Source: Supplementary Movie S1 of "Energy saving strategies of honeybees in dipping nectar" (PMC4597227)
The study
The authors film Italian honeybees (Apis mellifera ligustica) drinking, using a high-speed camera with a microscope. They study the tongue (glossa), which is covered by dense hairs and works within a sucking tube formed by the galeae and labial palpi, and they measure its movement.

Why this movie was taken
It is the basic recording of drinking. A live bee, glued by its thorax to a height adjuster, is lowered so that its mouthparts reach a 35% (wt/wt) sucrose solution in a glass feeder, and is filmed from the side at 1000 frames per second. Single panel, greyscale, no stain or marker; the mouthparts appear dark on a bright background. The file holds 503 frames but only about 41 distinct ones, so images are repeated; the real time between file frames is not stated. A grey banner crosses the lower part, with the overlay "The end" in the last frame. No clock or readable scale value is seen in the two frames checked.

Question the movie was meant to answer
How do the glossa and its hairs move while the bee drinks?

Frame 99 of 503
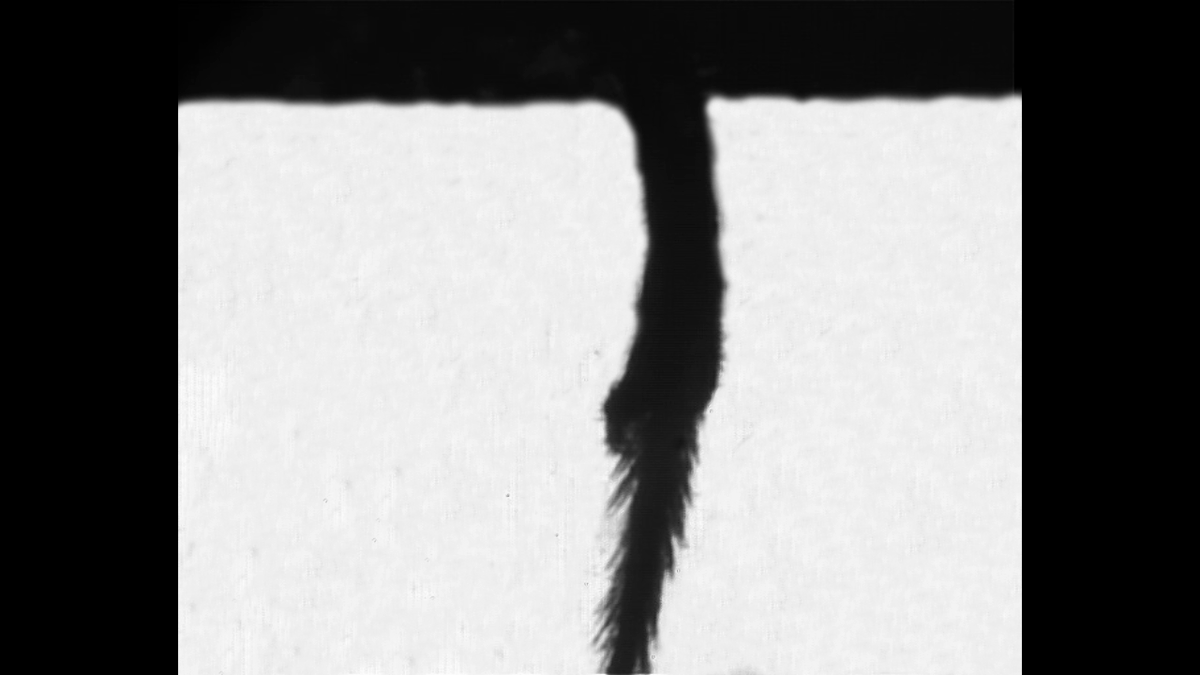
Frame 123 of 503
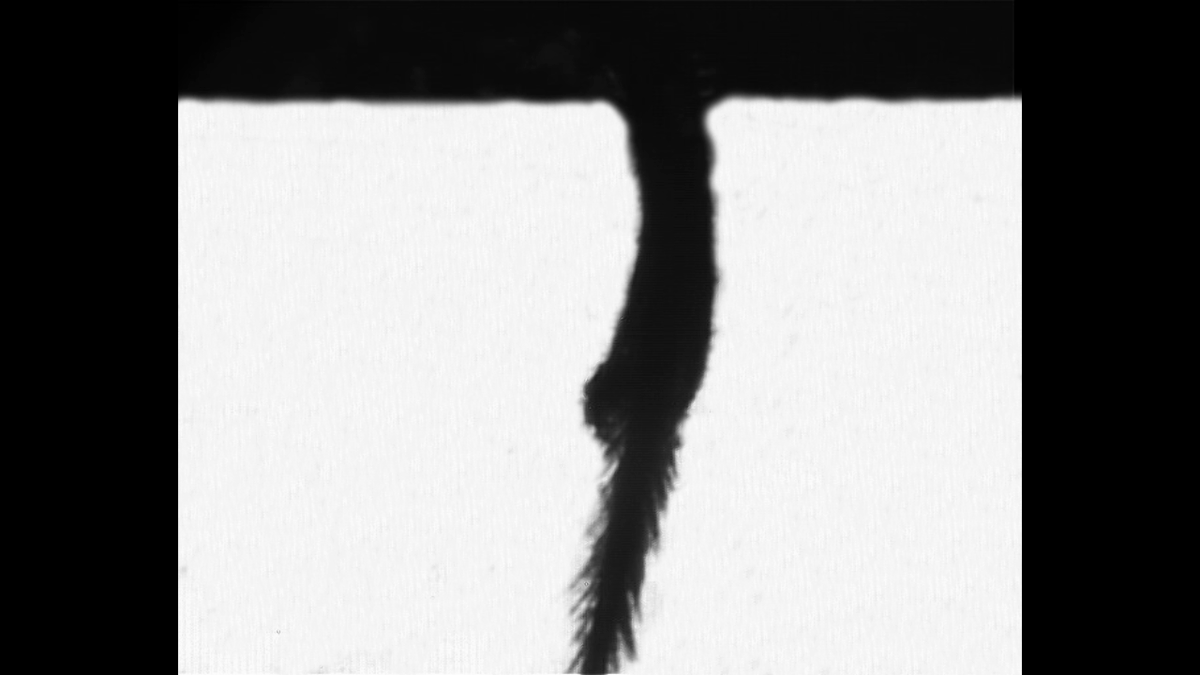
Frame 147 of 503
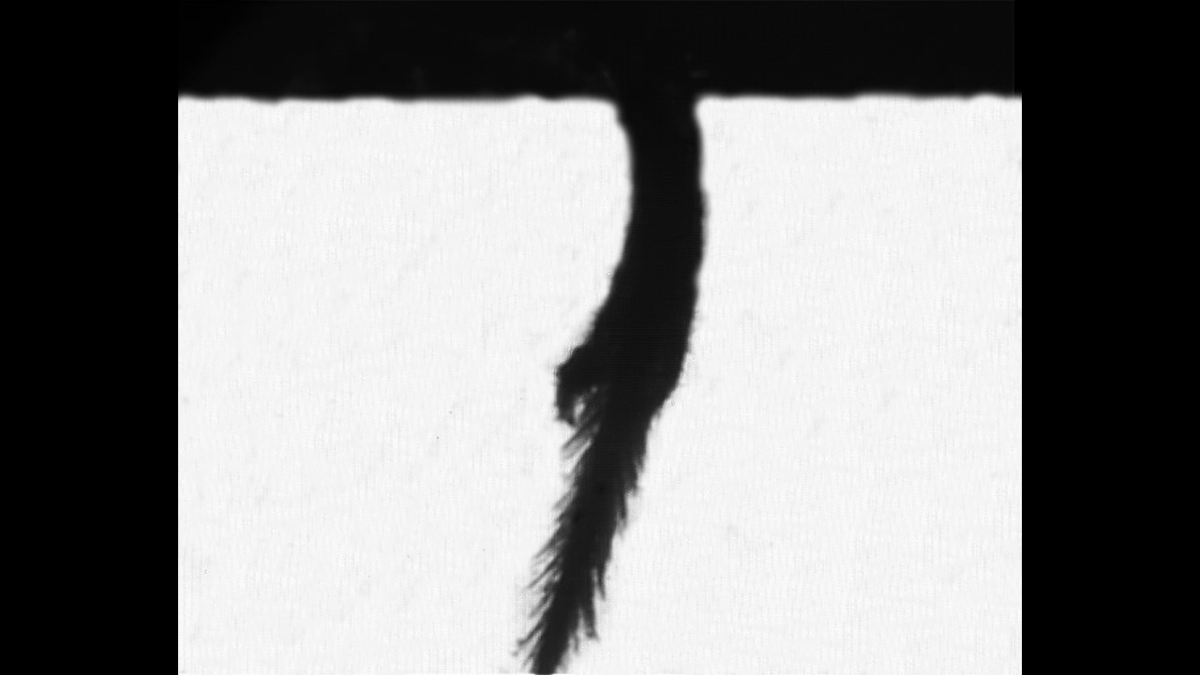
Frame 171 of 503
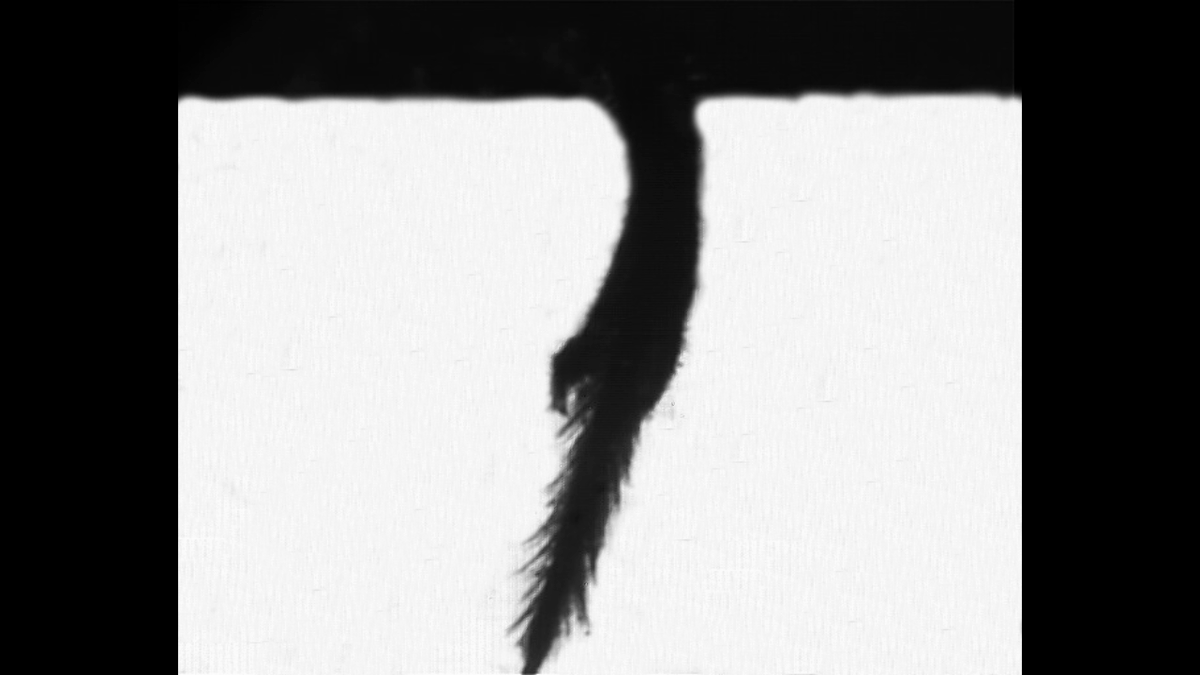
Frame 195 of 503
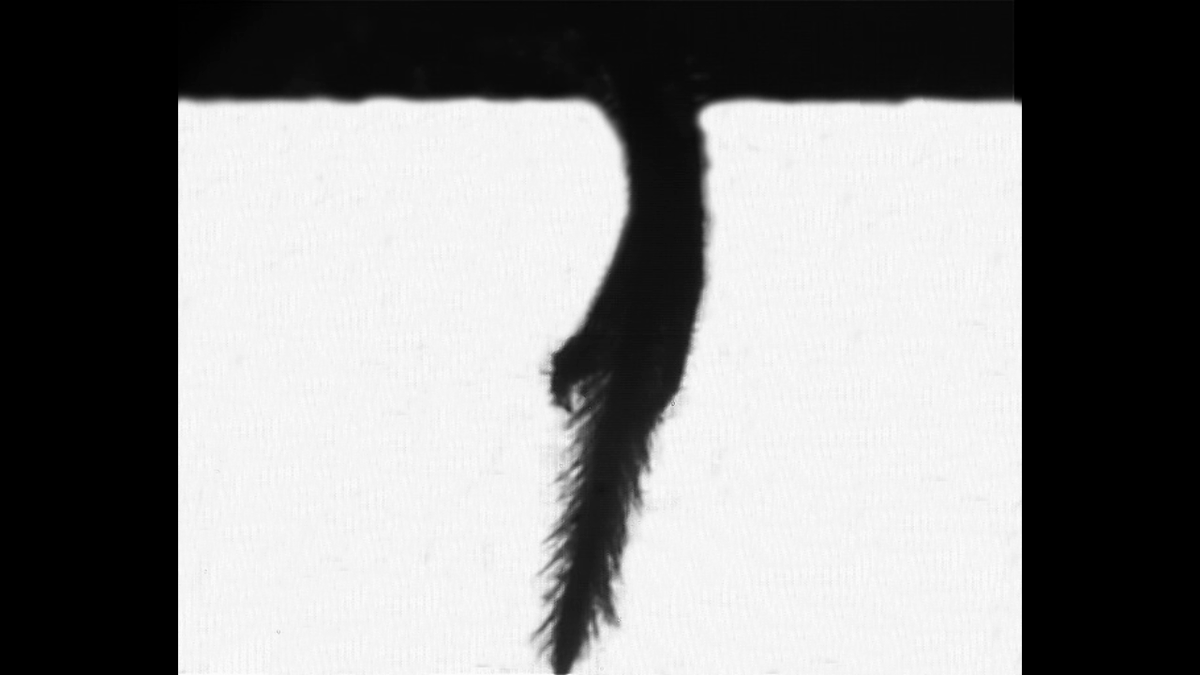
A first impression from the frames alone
The brush goes on widening after the tongue has probably turned back. Seen: matched tufts have risen relative to the sheath by frame 123, yet the same stretch is wider in frame 219 than in frame 99, as the notes measured. Inference: liquid passing tip-pointing hairs during inward motion should press them flat, so widening suggests that the tongue is still lengthening its segments or otherwise lifting hairs after the turn. Hair posture would then be driven partly separately from the stroke. Tongue twisting and the small size of the inward slide are the main caveats.

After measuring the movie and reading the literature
Bee tongue hairs keep spreading during the in-stroke
In one filmed stroke of one honeybee, the tongue hairs went on spreading for about 80 to 100 milliseconds while the tongue slid back in, and did not flatten afterwards while they could still be followed.

This is one stroke of one bee in one view, with no other movie. What causes the hairs to rise was not tested, and roll of the tongue about its own axis cannot be excluded without a second camera.

A honeybee laps nectar by shooting out a hairy tongue with its hairs flat, then drawing it back slowly as an open brush. The first reader saw the brush still widening after the tongue had turned back, and asked whether hair posture is partly independent of the stroke.

The movie is 21 repeated stills, 20 ms apart by the paper's labelled figure, so the claim covers 80-180 ms. I straightened the tongue and followed tufts. They move inward in 9 of 9 steps from 80 ms (29, 21, 16, 4, 11, 14, 13, 23, 15 px). The sheath rises too, so relative motion is smaller but inward or near zero. The turn itself is not seen.

Six separate bands of tongue were carried with the tufts. Their outline widened in 24 of 26 band-steps from 80 to 180 ms, and by 20-30% from 100 to 180 ms in the five bands that could be followed; both flanks took part. Afterwards no band closed, though the slide reached 23 px per step. At matched tilt, 5 of 5 bands were still wider later. The observation is confirmed.

Some measurements go the other way. Widening nearly stops at 120-140 ms. A window fixed in the image first narrows. The left hair angle rises from about 12 to 27 degrees and then falls slightly to 21-24; the right angle shows no clear rise, where the method is unreliable.

The interpretation is partly supported. Inward flow should press tip-pointing hairs flat, yet they open and do not close again, so flow alone does not set posture. The reader's mechanism, segments still lengthening, is only hinted at: 160-180 ms shows about 3-5% local lengthening on both flanks, but net strain over 100-180 ms cannot be told from zero. Passive spring-back of hairs remains possible.

The source already says that hairs rise when retraction begins, under the bee's control rather than by flow, though its figure skips 40-180 ms. The nearest paper opened, a review, reports hair erection out of step with tongue movement and tied to segment length. The general point is therefore known. What may be new is a pause and second rise while the slide nearly stops. Two cameras at the full 1000 frames per second, over several strokes and bees, would decide it.

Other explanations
1. Still moving outward until full spread (the reader's refuter). Against: inward in 9 of 9 steps from 80 ms; relative to the palp inward or near zero. 3%.

2. Tilt or twist changes the outline. In-plane tilt tested: at matched tilt (12.5 and 13.0 degrees; 100 and 160 ms) 5 of 5 bands are wider later by 7 to 10 px; 100 vs 240 ms (12.5, 12.8) 3 of 3 wider by 14 to 16 px. For: width and tilt are weakly negatively correlated in 6 of 6 bands (r -0.14 to -0.53), and tilt falls from 17.9 to 8.0 degrees during the fastest widening. Roll about the axis is untested; tufts stay matched on both flanks and both flanks widen. 12% as main cause, about 30% as a contributor.

3. Drag sets posture, hairs opening when the slide slows. For: the largest gain is at 140->180 ms with shifts of 4 and 11 px. Against: width rises at 29 and 21 px per step too, and does not fall at 23 px per step. 8%.

4. Passive spring-back of hairs released from the sheath. Fits a lagged rise to a plateau. Against: the pause at 120->140 ms, the source's argument for active control, and the review's report that dead tongues raise hairs only when stretched. 15%; overlaps with the best explanation.

5. Threshold, focus, band-placement or repeated-frame artefact. Against: three thresholds, 8-px placement test, repeats understood. Under 5%.

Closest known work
Nearest opened: PMC8465255 (review; hair passages, legends and references read; its figure images not viewed). It reports 'asynchronization between glossa movements and glossal hair erection' (Zhao et al. 2015, J Appl Phys) and close coupling of segment length with hair angle (Zhu et al. 2016, J Insect Behav: 20->38 degrees with 22.9->24.7 um). Same: hair posture out of step with displacement, internal segment mechanism. Differs: the text read does not say that hairs go on rising about 100 ms into retraction or pause on the way; its Fig. 4b may plot this. Left as possibly new: only the pause and second rise.

PMC4597227 (source, opened): hairs erect in retraction under the bee's control; no time course.

Not opened: the original Zhao 2015, Zhu 2016 and Wu 2015 (J Exp Biol) papers and Lechantre 2021 (PNAS), seen only as references (the searches in checks did not return Wu 2015 or Lechantre 2021); PMC12818393 (bumblebee tongue microstructure), opening lines only.

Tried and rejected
Stroke turn from the tip: out of view until about 240 ms. Galea tip from the right contour: unstable, y 388-489. Width at fixed image positions: mixes tongue parts. 60->80 ms matching: shifts from -24 to +57 px. Right-flank angle and angles below about 20 degrees: biased. Net strain: estimators disagree, from about +4% by chained steps to +1% by direct matching at 100->180 ms and +7 to +8% at 120->180 ms, so no claim is made. Two overlapping wide bands, the proximal one possibly touching the palp at 240 ms, were replaced by six separate bands that stop before the palp.

